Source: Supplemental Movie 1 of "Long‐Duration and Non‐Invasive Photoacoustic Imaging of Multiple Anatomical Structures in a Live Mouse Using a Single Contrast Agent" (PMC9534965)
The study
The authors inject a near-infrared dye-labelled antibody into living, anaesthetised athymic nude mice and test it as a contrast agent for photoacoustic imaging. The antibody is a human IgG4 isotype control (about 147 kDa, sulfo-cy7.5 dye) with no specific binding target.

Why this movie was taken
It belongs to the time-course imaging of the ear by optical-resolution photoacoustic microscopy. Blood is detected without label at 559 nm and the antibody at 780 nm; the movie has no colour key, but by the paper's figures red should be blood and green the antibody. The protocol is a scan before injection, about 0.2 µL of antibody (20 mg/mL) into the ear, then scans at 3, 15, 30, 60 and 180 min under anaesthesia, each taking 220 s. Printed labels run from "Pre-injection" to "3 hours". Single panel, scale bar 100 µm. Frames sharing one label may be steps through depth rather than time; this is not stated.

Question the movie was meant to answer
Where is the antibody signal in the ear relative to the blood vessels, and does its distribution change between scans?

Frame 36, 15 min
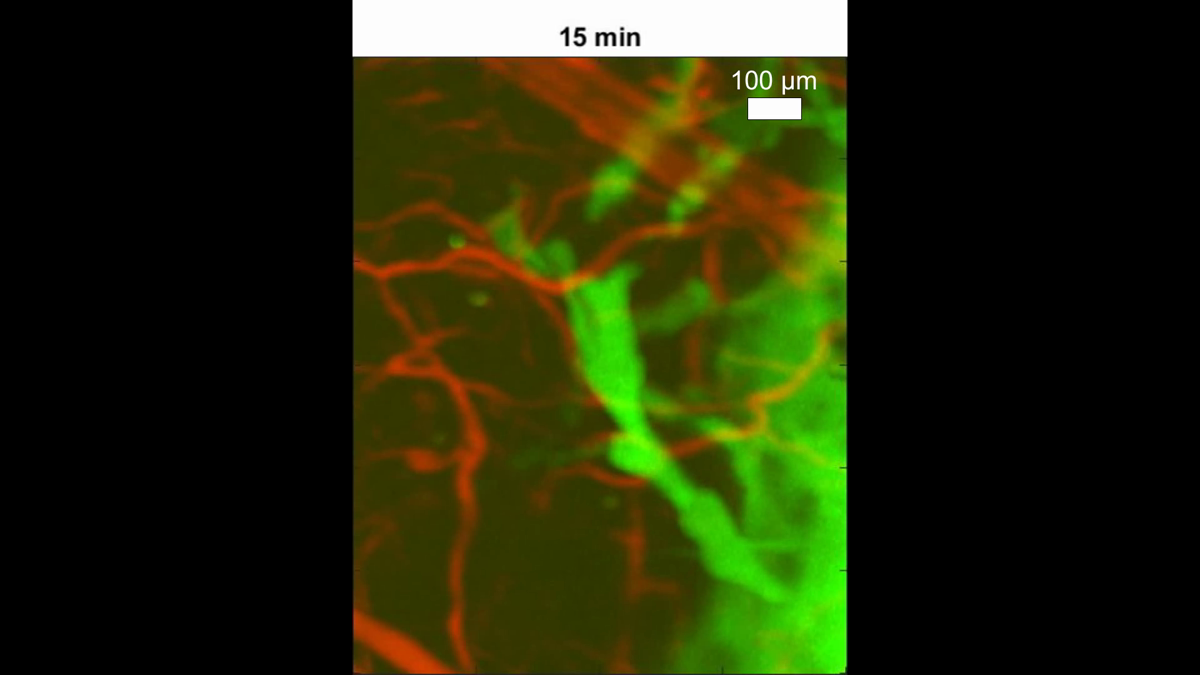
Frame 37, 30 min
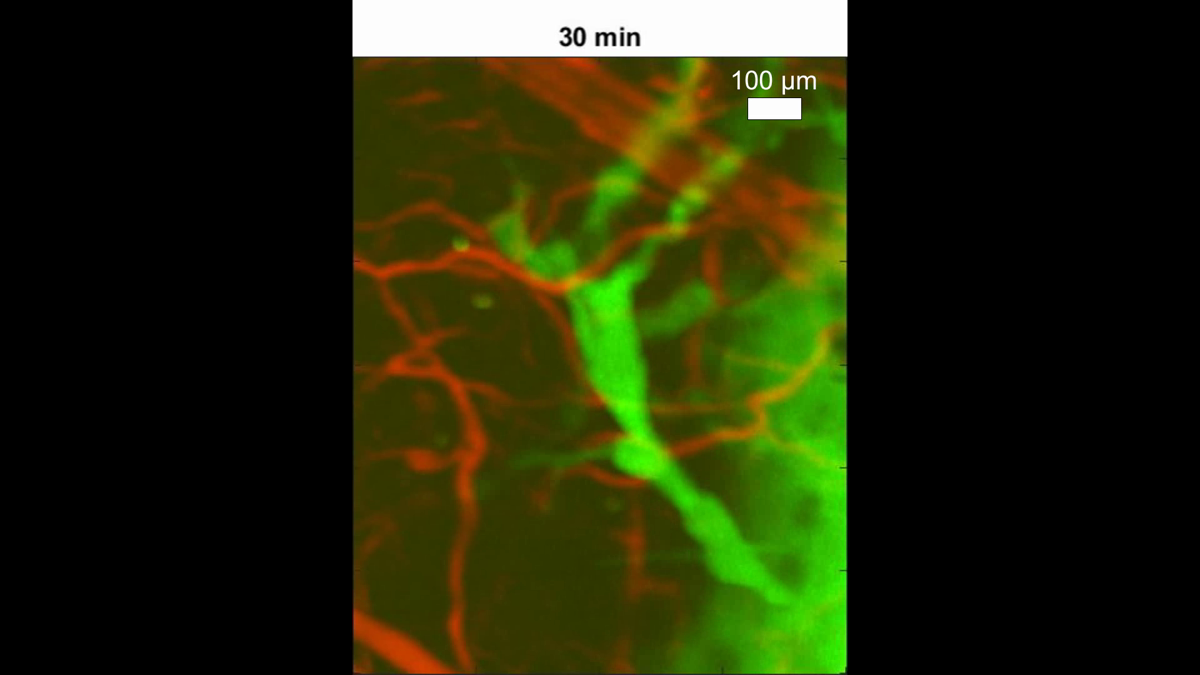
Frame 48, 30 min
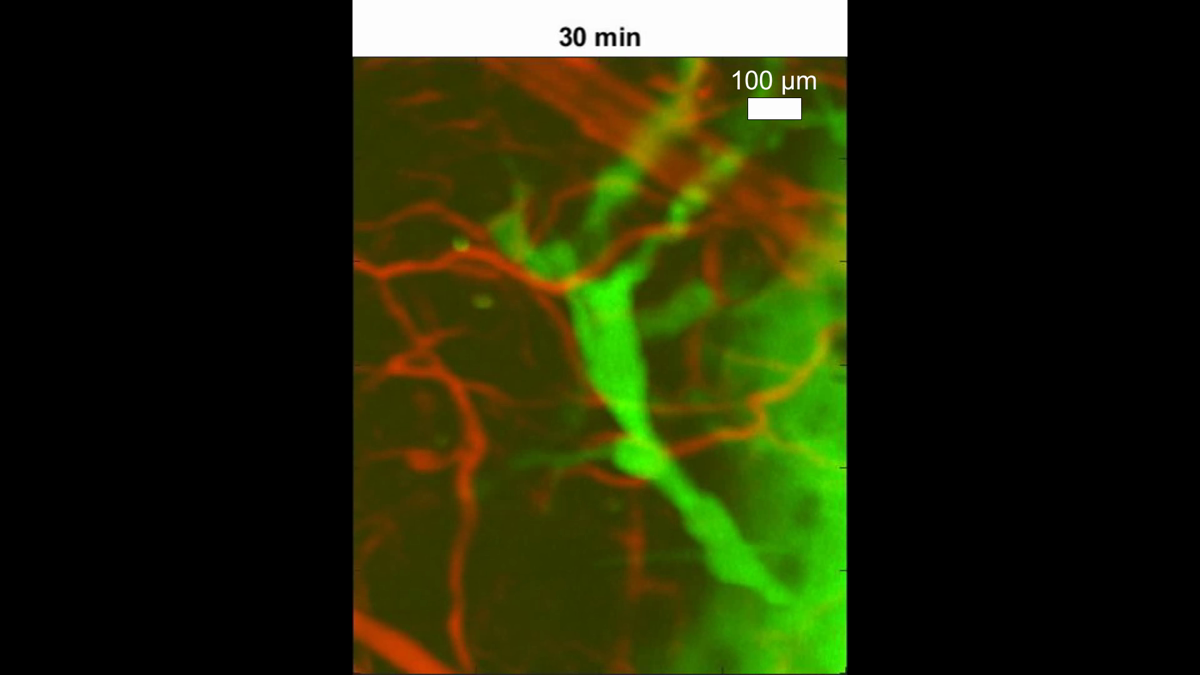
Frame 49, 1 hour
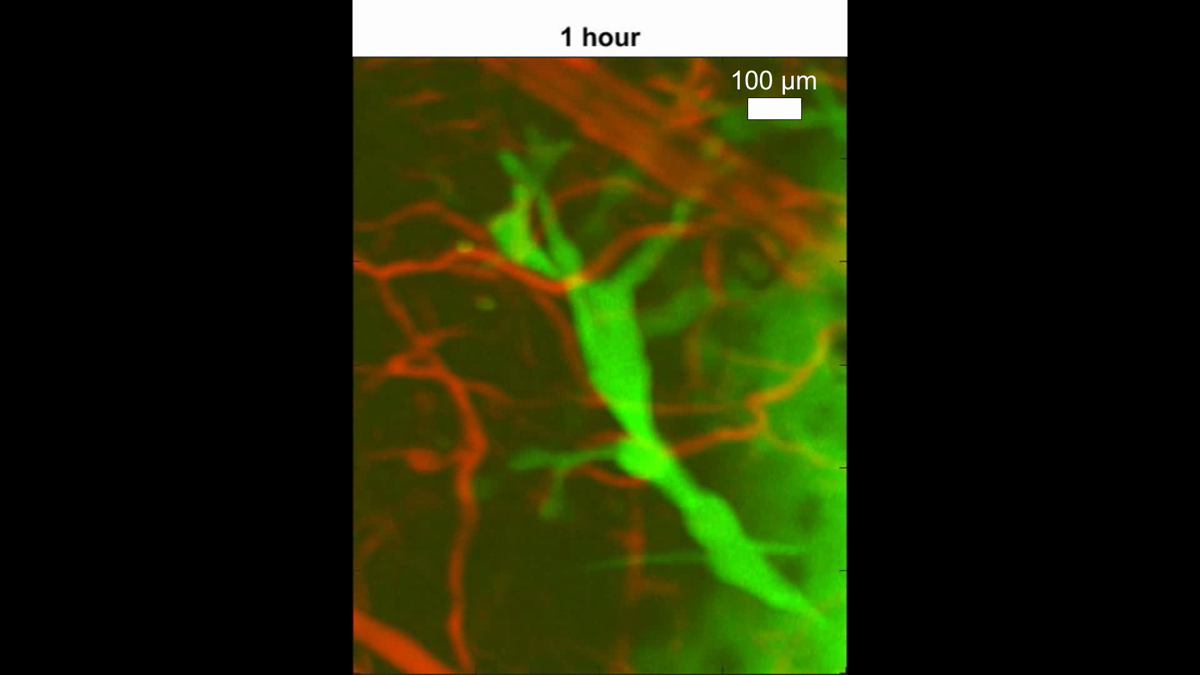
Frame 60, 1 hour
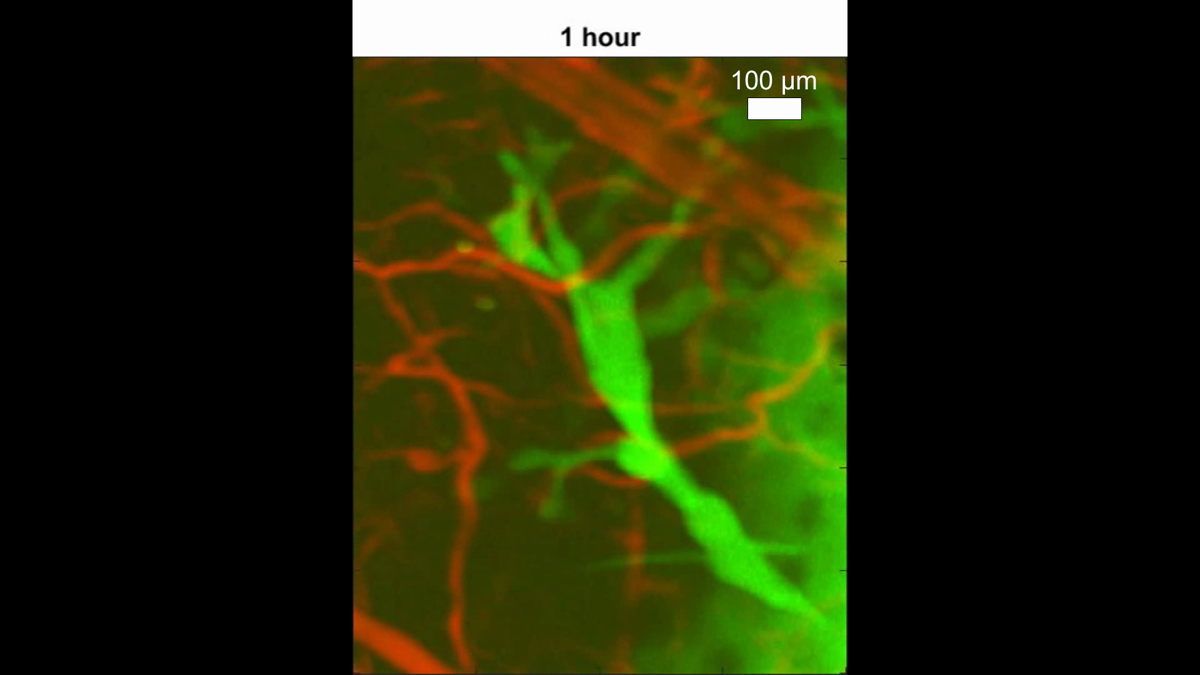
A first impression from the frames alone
Network-wide switch: one set of branches fades as another fills. Seen: between 30 min and 1 hour both crossing segments lose much of their signal. Over the same interval the fork arms, side branch and offshoot, and thin line gain signal, and the main channel stays bright. Opposite changes in one scan exclude a uniform gain change or bleaching as the whole cause. Inference: several branches changing together suggests a common hydraulic cause, such as valve states or contraction shifting flow, falling depot pressure, or outside pressure on the ear from the imaging contact or repositioning. The antibody image drifts relative to the reused blood map, so repositioning between scans is a real alternative. Rerouting among neighbouring lymphatics over tens of minutes would be worth documenting.

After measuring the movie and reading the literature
Lymph branches fill and empty at different times
In one mouse ear, two dye-filled lymph vessel stretches lost most of their dye between 30 and 60 minutes while six others gained it, but the gainers had begun filling earlier and two further stretches emptied at other times, so the six scans show staggered filling and emptying and do not establish one network-wide switch.

The measurement most against me comes first. If brightness is scaled to the two small fixed spots, all six gaining branches speed up between 30 and 60 min, by 1.7 to 3.1 times. Raw, or scaled to the trunk, five of six keep nearly the same rate and only the upper fork doubles. The spot scaling makes the trunk jump by a quarter, which I find less credible, but I cannot exclude it. So I no longer claim that gain rates are unchanged.

An antibody placed in the skin drains into lymphatic vessels, and this movie follows one patch of one mouse ear through six scans, each held as a still. The observation is real in part. Between 30 and 60 min both crossings faded, by 73% and 65%, six of six other branches brightened, and the trunk fell 2%. Opposite changes rule out uniform dimming as the whole cause. Drift was smaller than in an earlier interval without such loss, and the widths of the trunk neck and thin line hardly changed. The spots did dim by 20-27%, and there are no depth data, so an optical contribution remains possible.

A network-wide switch is not established, because the timing is staggered. All six gainers were already rising in both earlier intervals. Of four losing segments, the low bridge emptied between 15 and 30 min and the right stub mainly after 60 min. The low-bridge drop does not depend on scaling. Against this, the number of pixels losing signal per minute does peak at 30-60 min, so a local event at the two crossings is a fair rival.

My preferred explanation is continuing spread from a full trunk, plus emptying of early-filled segments as the injected bolus declines, at about 60%. Flow, pressure and valves were not measured, so every cause is untested. Photoacoustic signal is also not a strict measure of concentration for this dye.

The source paper reports the filling and marks the fork and side branch with arrows. It does not discuss the fading; the crossings probably lie beneath Figure 2a's time labels. Unequal parallel lymphatics and a brief bolus response are known in rat tail, and rerouting after node removal over days. What is left as new is the loss timing in this one ear.

Both crossings first show signal joining them to the trunk at 30 min, one scan before fading. A newly open link is possible but rests on two segments. Movie 2 is the same field enlarged and Movie 3 a rotating view, so nothing here is independently repeated.

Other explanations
1. Network-wide hydraulic switch (valves, contraction, outside pressure), about 12%. For: 2 crossings fall and 6 branches rise in one interval; spot scaling gives 6 of 6 accelerating. Against: all 6 were already rising; 2 of 4 losing segments have other timing; raw and trunk scaling give acceleration in 1 of 6.
2. A local event emptying only the two crossings, about 15%. For: signal first joins both to the trunk at 30 min (A gap 13 to 50, B trunk-side piece 29 to 78), one scan before both fade; bead width falls from about 32 to 20 µm on the movie's scale bar. Against: one ear, two segments; width measured on a dim remnant.
3. Focus, repositioning or optical change as the main cause, about 10%. For: the two fixed spots fall 20-27% at 30-60 min; no depth stack exists to test defocus directly. Against: drift is about 3 px, less than the 4.5 px from 3 to 15 min; trunk neck width 31.6 then 34.0 µm, thin line near 12 µm; stated depth of focus about 300 µm for a 200-250 µm ear; crossings stay dim in all 3 later scans.
4. Dye signal changing without dye moving, about 2%. For: PMC10704085 says signal is not a direct measure of concentration. Against: neighbouring segments change in opposite directions.
5. Uniform gain or bleaching as the whole cause, about 1%. Against: opposite signs in one scan; trunk only 2% lower.

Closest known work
Nearest: PMC9534965 (source, opened). Same ear, same filling of new branches. Left as new: the timed loss of two crossings and two other segments beside those gains, in one ear.
PMC3744037 (passages opened): rat tail, near-infrared; two parallel collectors fill unequally, with a 2-5 min response to the bolus before a steady state. Same idea; different organ, scale, tracer, duration.
PMC4149501 (passages opened): lymph rerouted through collaterals in mice seen 2 days after node removal; true rerouting, but surgical and over days.
PMC10704085 (passages opened): same antibody in mouse ear; signal cannot be read directly as concentration.
PMC8654485 (passages opened): lymphatic and venous clearance routes; no branch-level time course in the passages read.

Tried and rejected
Frames sharing a label as depth or time steps: rejected, held stills. Movie 2 as a replicate: rejected, same field enlarged. Defocus as main cause: not favoured on drift and widths, but not excluded without depth data. Three sampling windows (9, 17, 23 px) gave similar time courses. "Gain rates unchanged" as a firm claim: withdrawn, since it fails under spot scaling. Front speeds: not attempted, too few scans. Eight literature searches found no report of such a switch in ear lymphatics over tens of minutes; they cover titles and abstracts only.

